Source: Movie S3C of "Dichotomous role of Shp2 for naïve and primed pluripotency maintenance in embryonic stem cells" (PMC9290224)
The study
The authors deplete or inhibit Shp2 (gene Ptpn11) in mouse embryonic stem cells (ESCs) and test what it does under two culture conditions: naïve (LIF plus inhibitors of Mek1 and Gsk3β, "LIF+2i") and primed (bFGF/Activin).

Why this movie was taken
It is one of four companion movies comparing wild-type and Shp2-knockdown (KD) cells in each medium. This one shows KD cells, a stable Ptpn11 shRNA line made in OG2 naïve mouse ESCs, in LIF+2i. Single panel, transmitted light only, no fluorescent marker shown. Live imaging on a JuLi Stage, one image per hour. Scale bar 500 µm. The printed clock (hours:minutes:seconds) starts at 0 h and reads 66 h in the last frame; the printed frame totals differ between first and last frames (23, then 77), so the file may join two recordings and the clock may restart; this is unsure.

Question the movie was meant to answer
How do Shp2-knockdown ESCs behave over time in LIF+2i medium, in cell number and colony appearance?

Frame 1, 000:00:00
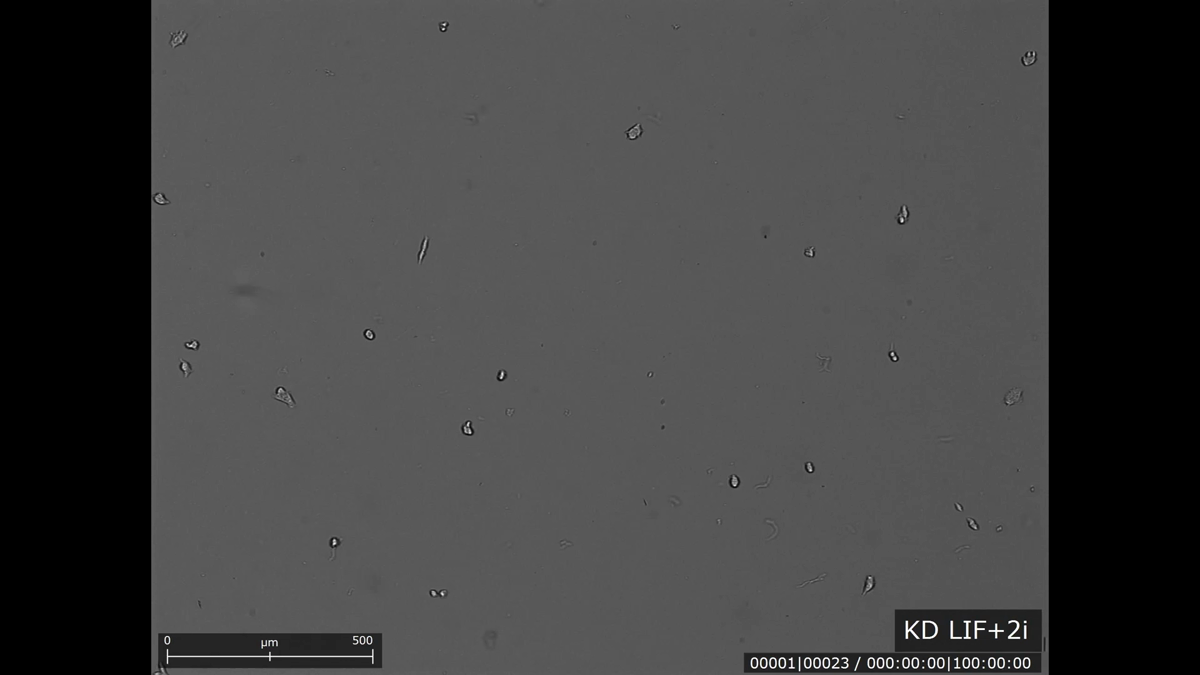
Mouse ESCs divide and self-renew as long as their signalling favours pluripotency over differentiation. In other work, LIF acts through gp130 and JAK to activate Stat3, Gsk3β inhibition stabilises β-catenin and relieves Tcf3 repression of pluripotency genes, and Mek1 inhibition blocks the Erk signal that pushes cells out of the naïve state. Shp2 normally carries receptor signals toward Ras–Erk and can restrain LIF–Stat3 signalling. These cells carry a Ptpn11 shRNA, so Shp2 should be reduced, although nothing in this image reports its level. Because 2i already blocks the pathway below Shp2, the test is whether the cells still need the phosphatase to survive, proliferate and build the compact, domed colonies typical of naïve ESCs.

The culture is now at a sparse, pre-colony stage: roughly two dozen cells or tiny clusters are scattered over more than 3 mm², mostly too far apart to touch. Many cells are rounded and refractile, probably weakly attached or recently seeded, while others have attached and spread into spindle or angular shapes, some with thin processes. A few doublets could be new daughters or cells plated together. With no domed colonies yet, later ones would have to arise by division, aggregation of these founders, or both.

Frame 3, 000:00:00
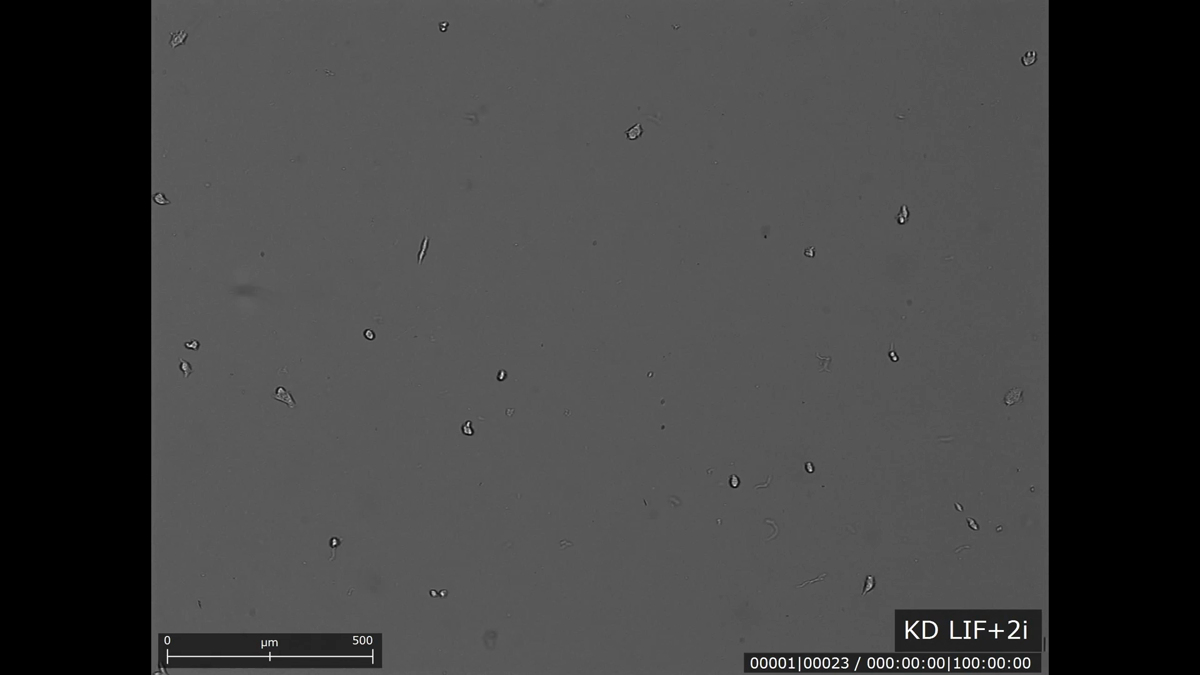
The cells have not visibly changed: every founder, including the doublets, the spindle-shaped cell and the spread angular cells, keeps the same place and outline, and the printed clock still reads 0 h. This is almost certainly the same hourly image held over several video frames, so no culture time has passed. The stillness therefore says nothing about whether Shp2-depleted ESCs are arrested, poorly motile or slow to divide. Living ESCs would probably shift their edges or position at least slightly over a real hour.

The scattered founders remain the baseline for cell number. Whether the doublets are recent daughters or cells plated together, and whether the rounded cells will attach, divide or die, can only be judged once the clock advances.

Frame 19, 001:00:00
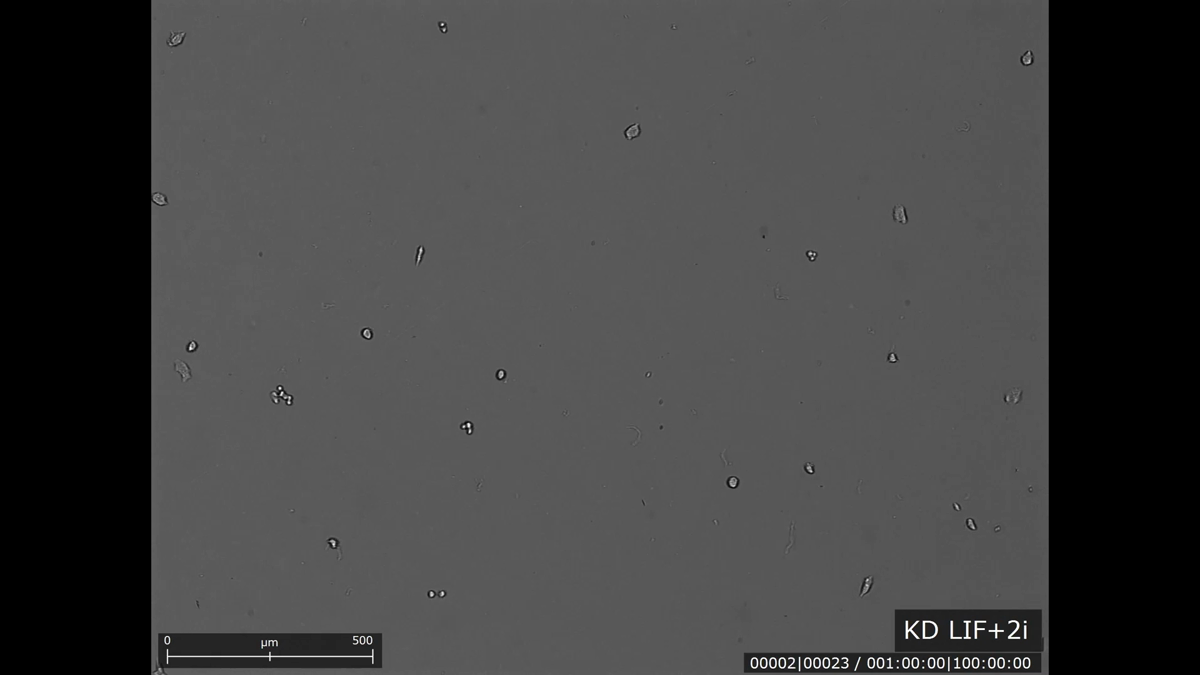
The founders are actively reshaping their adhesions and cytoskeleton within this first hour, so the earlier stillness was indeed a held image. Some cells gain grip: the spindle-like cell near the lobed one flattens into a thin, broad, low-contrast sheet, and a compact elongated cell elsewhere also spreads, as expected if new integrin contacts let actin push the edge outward. Others pull in: the long spindle shortens by about a third, probably through actomyosin contraction.

The sharpest change is in a spread angular body, now a cluster of about five bright, rounded units; a smaller angular body likewise resolves into three. One hour is too short for repeated ESC division. Either cells flattened together have rounded up and loosened, or a cell is blebbing and fragmenting in apoptosis. The units' roughly cell-like size leaves both open; renewed spreading would argue against death.

Founders hardly migrate and no clear division appears. Without the wild-type movie, none of this can be assigned to Shp2 loss.

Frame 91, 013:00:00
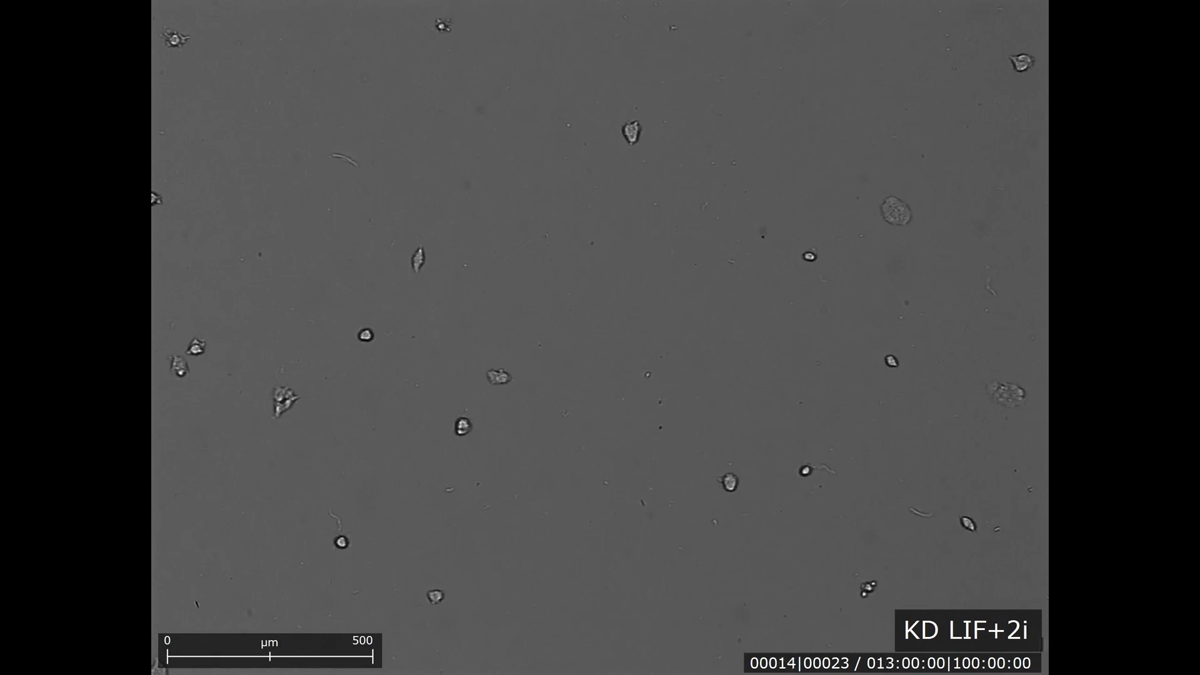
The founders are mainly consolidating into adherent units, partly by joining each other, and their number has not risen. About 22 sites remain, nearly all at their original positions, so motility is low. The five-unit cluster re-forms a flat body within about an hour and stays spread until 11 h, which argues against the apoptosis I considered earlier. The three-unit group merges into one compact body just as fast. Two separate pairs each become one unit: one closes its gap by about 4 h, and the other touches at 6 h and is a single spindle by 7 h. Adhesion (E-cadherin in other ESC work) probably draws them together, so aggregation contributes to these early units alongside any division.

Two thin cells or small groups broaden. One of them contracts into bright, rounded parts at 10 h and re-spreads wider within an hour, while other founders stay rounded, so attachment is uneven. The newly joined spindle rounds into about three lobes at 10 h and then compacts. From 12 h the re-spread body shows bright, rounded parts, and a former spindle-shaped founder, compact since about 8 h, breaks into several beads; rounding for division or early death could explain either.

A round founder has become a larger, lobed body, possibly after a division. Twelve hours allows roughly one ESC cycle, yet no domed colony has formed; whether this lag reflects Shp2 loss needs the wild-type comparison.

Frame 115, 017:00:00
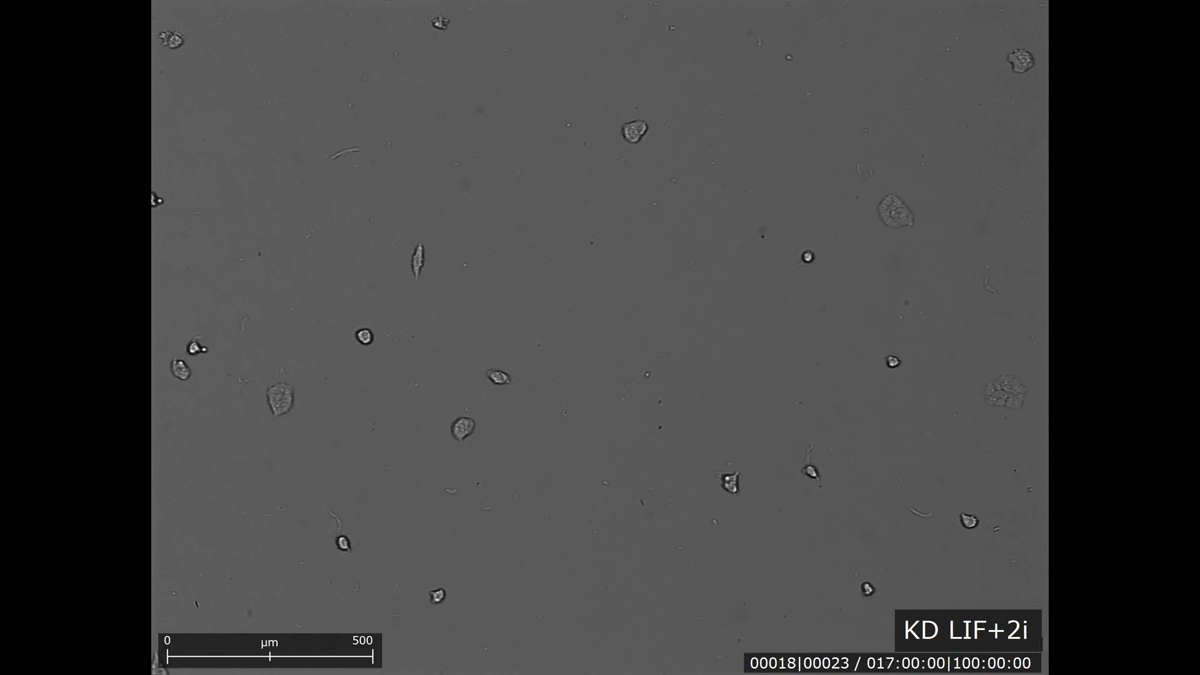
The founders keep cycling between brief rounding and renewed spreading, with a slow net gain in adhesion. The contracted body flattens again within an hour and becomes a smooth sheet. Its smaller neighbour and the lobed body near the far edge break into bright, rounded parts at 14 h and re-form by about 15 h, the latter then broadening. The beaded former spindle also compacts, so early death now looks less likely for these units.

Rounding for roughly an hour followed by re-spreading fits mitosis, when ESCs loosen focal adhesions and stiffen their cortex, but contraction without division could look similar. The flat bodies span about 70–90 µm, large for one ESC, so they are probably small groups whose internal cell number cannot be counted here.

Two compact units carry a small bright bead at 17 h, possibly blebs or dying fragments. All 22 or so sites persist, without evident merging or domed colonies: survival is good, but growth remains slow or hidden.

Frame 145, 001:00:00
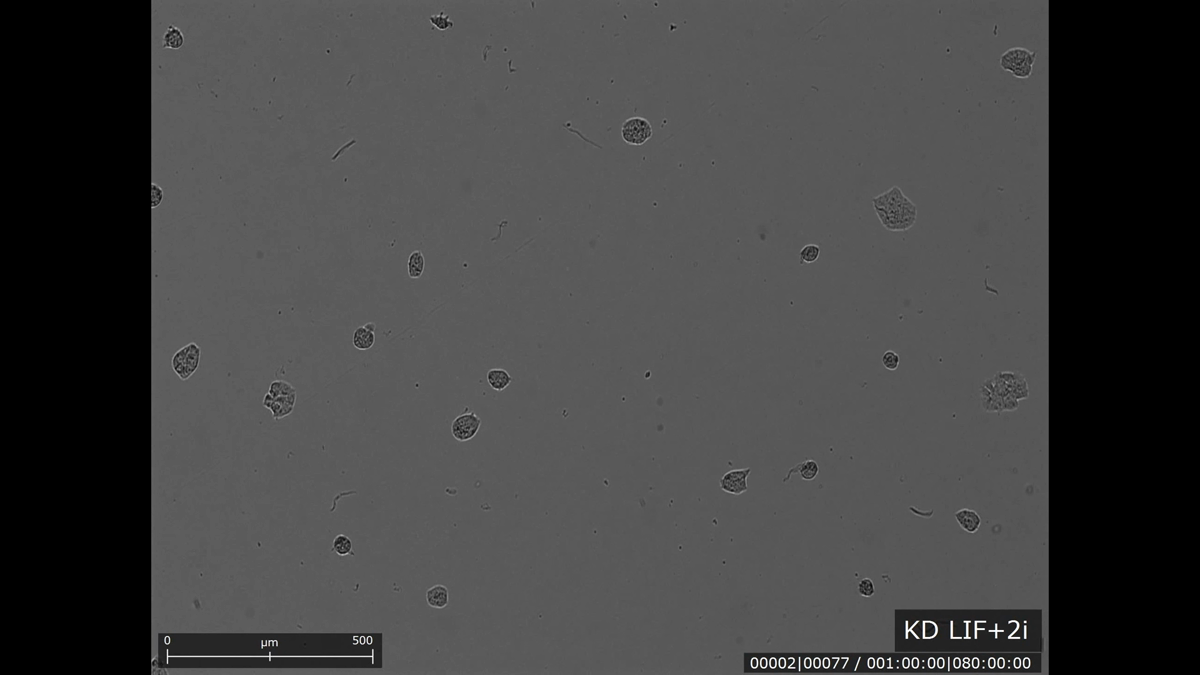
The founders have survived and mostly enlarged in place, although the clock has restarted in a second recording after a gap of unknown length, so no rate can be calculated across it. The scattered units keep their relative positions, marking the same field and low motility. Many formerly compact units now cover more surface, consistent with stronger matrix adhesion, hidden divisions or both. Refocusing changed their texture, so lost brightness is not evidence of flattening. The spindle has become a short oval, probably by retracting its tips.

Two neighbours, one formerly carrying a bead, are replaced by one larger angular body. They probably joined, which would explain the drop to about 22 sites, but loss of one and spreading of the other is possible.

Within the new first hour, a smooth sheet becomes cleft with rounded parts, resuming the earlier contraction cycle; mitotic rounding or loosened cell contacts could cause this. A round unit also pushes out a lobe. No domed colony has formed.

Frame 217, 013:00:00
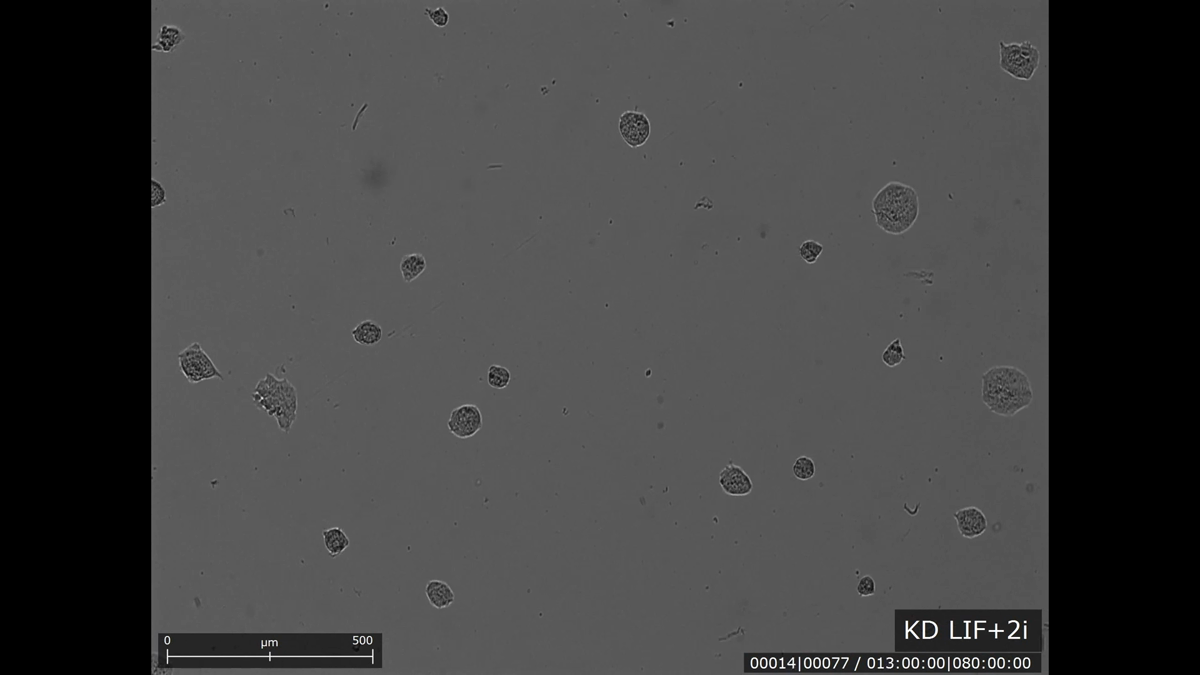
The founders are growing slowly into small colonies, each in place. All 22 or so sites persist for these 12 hours, without merging or clear detachment. Several compact units widen, their projected area increasing by perhaps a third to a half; if they thicken too, this could hide about one round of division, but spreading alone could contribute.

The large cleft sheet closes within two hours, roughens again at 11 h and is smooth by 13 h, while its flat neighbour roughens at 5 h and becomes a rounded disc by 11 h. Both reach about 110–125 µm across. Recurring contraction without loss fits mitotic rounding of individual cells inside a group, though unsynchronised actomyosin pulses could do the same.

The lobe seen at 1 h is reabsorbed by 3 h, so it was not a separating daughter. Two neighbouring bodies send out angular, pointed edges, and one roughens along one side at 13 h. Flat sheets thus coexist with compact units, suggesting uneven balance between matrix and cell–cell adhesion; pluripotency state is not reported.

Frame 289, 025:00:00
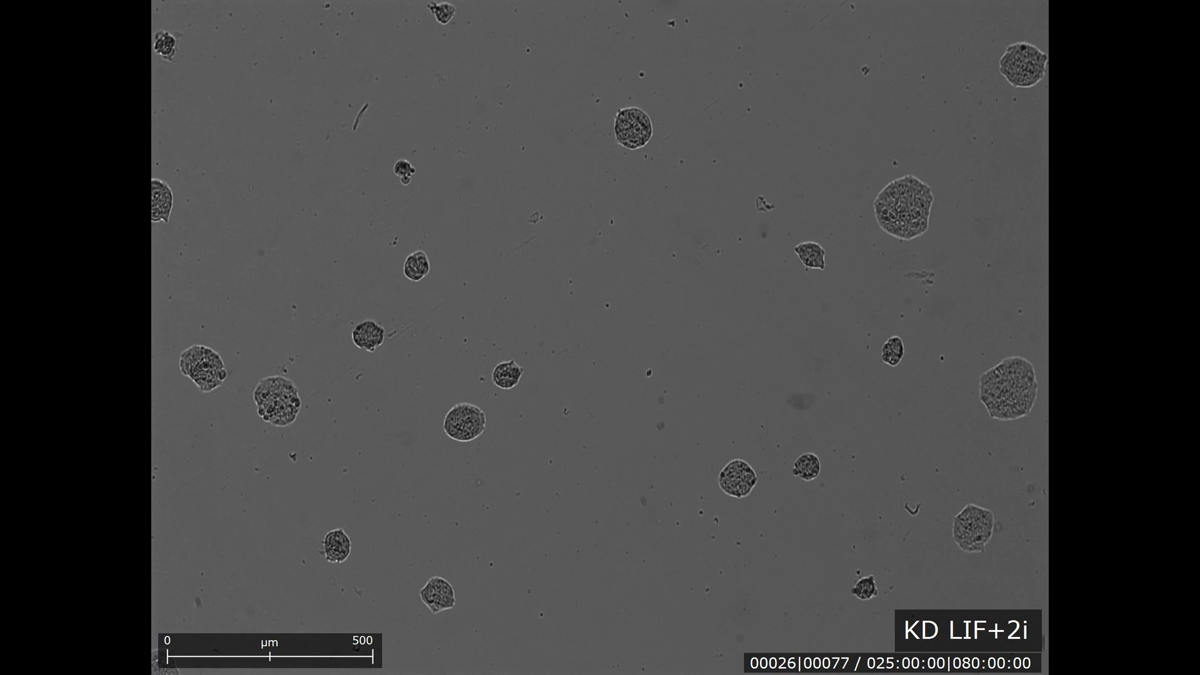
The established founders now behave as expanding colonies: all persist in place, and most gain roughly 30–65% in projected area over 12 hours. If shape is unchanged, one doubling of cell number would enlarge area by about 60%, so the fastest, including the two largest sheets, now about 140–160 µm across, could have completed about one cell cycle. Spreading may still contribute. Most small, compact units enlarge by a similar proportion, so at this stage small size reflects a small start more than a slower pace.

The jagged sheet draws in its long protrusion by about 19 h and becomes a disc with rounded cells along its edge by 25 h, with little net gain in area. Its neighbour rounds, re-forms a point and rounds again. Cortical tension and cell–cell adhesion probably now outweigh edge spreading there, although the outlines remain dynamic.

A small unit appears by 15 h near an earlier out-of-focus shadow, so it probably settled from suspension. It spreads briefly around 19 h, then becomes beaded, suggesting weak attachment or early death.

The largest colonies remain broad and flat, without obvious doming; Shp2's contribution still needs the wild-type comparison.

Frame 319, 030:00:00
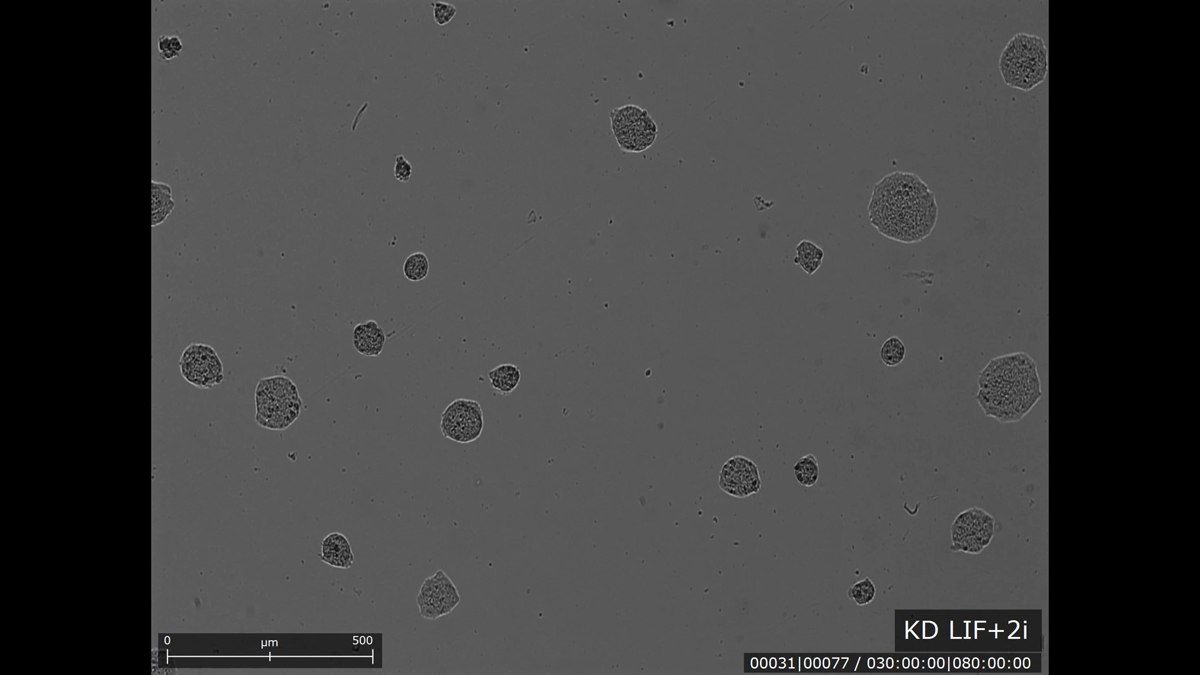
The colonies keep expanding in place, but unevenly. The two largest sheets each gain roughly 25–30% in area over these 5 hours, reaching about 160–175 µm across, and one fills out its indented edge into a nearly smooth disc. If this rate held without thinning, area would double in about 15 hours, which is compatible with proliferating ESCs, though edge spreading probably contributes. A smaller flat colony also broadens and becomes pointed, while several compact units barely enlarge.

Two neighbouring colonies with rounded cells along their edges become smoother with little area gain, as if those cells had re-spread or been drawn back by cell–cell adhesion; completed mitoses are possible but not resolved. The small beaded unit pulls together within an hour and stays compact, which weakens my earlier suggestion of early death.

All sites persist without merging, and doming is still not evident. Shp2-depleted cells therefore sustain colony growth here, but their rate relative to wild type remains unknown.

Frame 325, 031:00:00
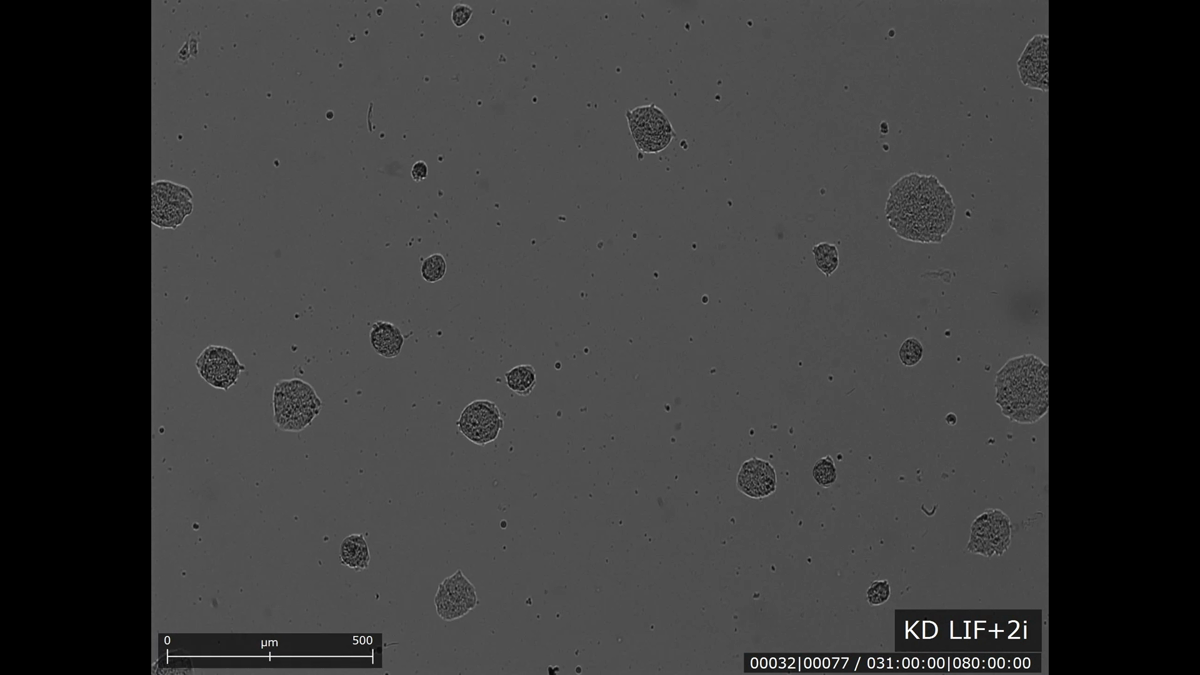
The attached colonies hold firm through what was probably a disturbance of the culture, such as a medium change. Between 30 and 31 h, all of them shift together by about 40 µm relative to the field, so this is plate displacement and not migration; the companion wild-type field jumps by the same distance at the same hour. At the same time many new small particles appear and some loose fragments vanish, which fits stirred or replaced medium. Fresh cell death could also add particles, but the colonies do not visibly break up.

One small, beaded cell cluster near the field's corner loses its rounded mass, and two thin, elongated cells remain spread in its place. The loosely held cells most likely detached while those gripping the substrate stayed, although rapid flattening of part of the cluster is possible. The site is therefore reduced but not lost. A small elongated unit becomes rounder and loses its protruding bead, by shedding or reabsorbing it.

The large colonies gain almost no area, several small ones shrink by roughly 5–15%, and several margins become more serrated, as if edge cells contracted between remaining adhesion points. Refocusing may sharpen this. The partial loss probably reflects weak anchorage under flow, so it is poor evidence for an Shp2 survival defect.

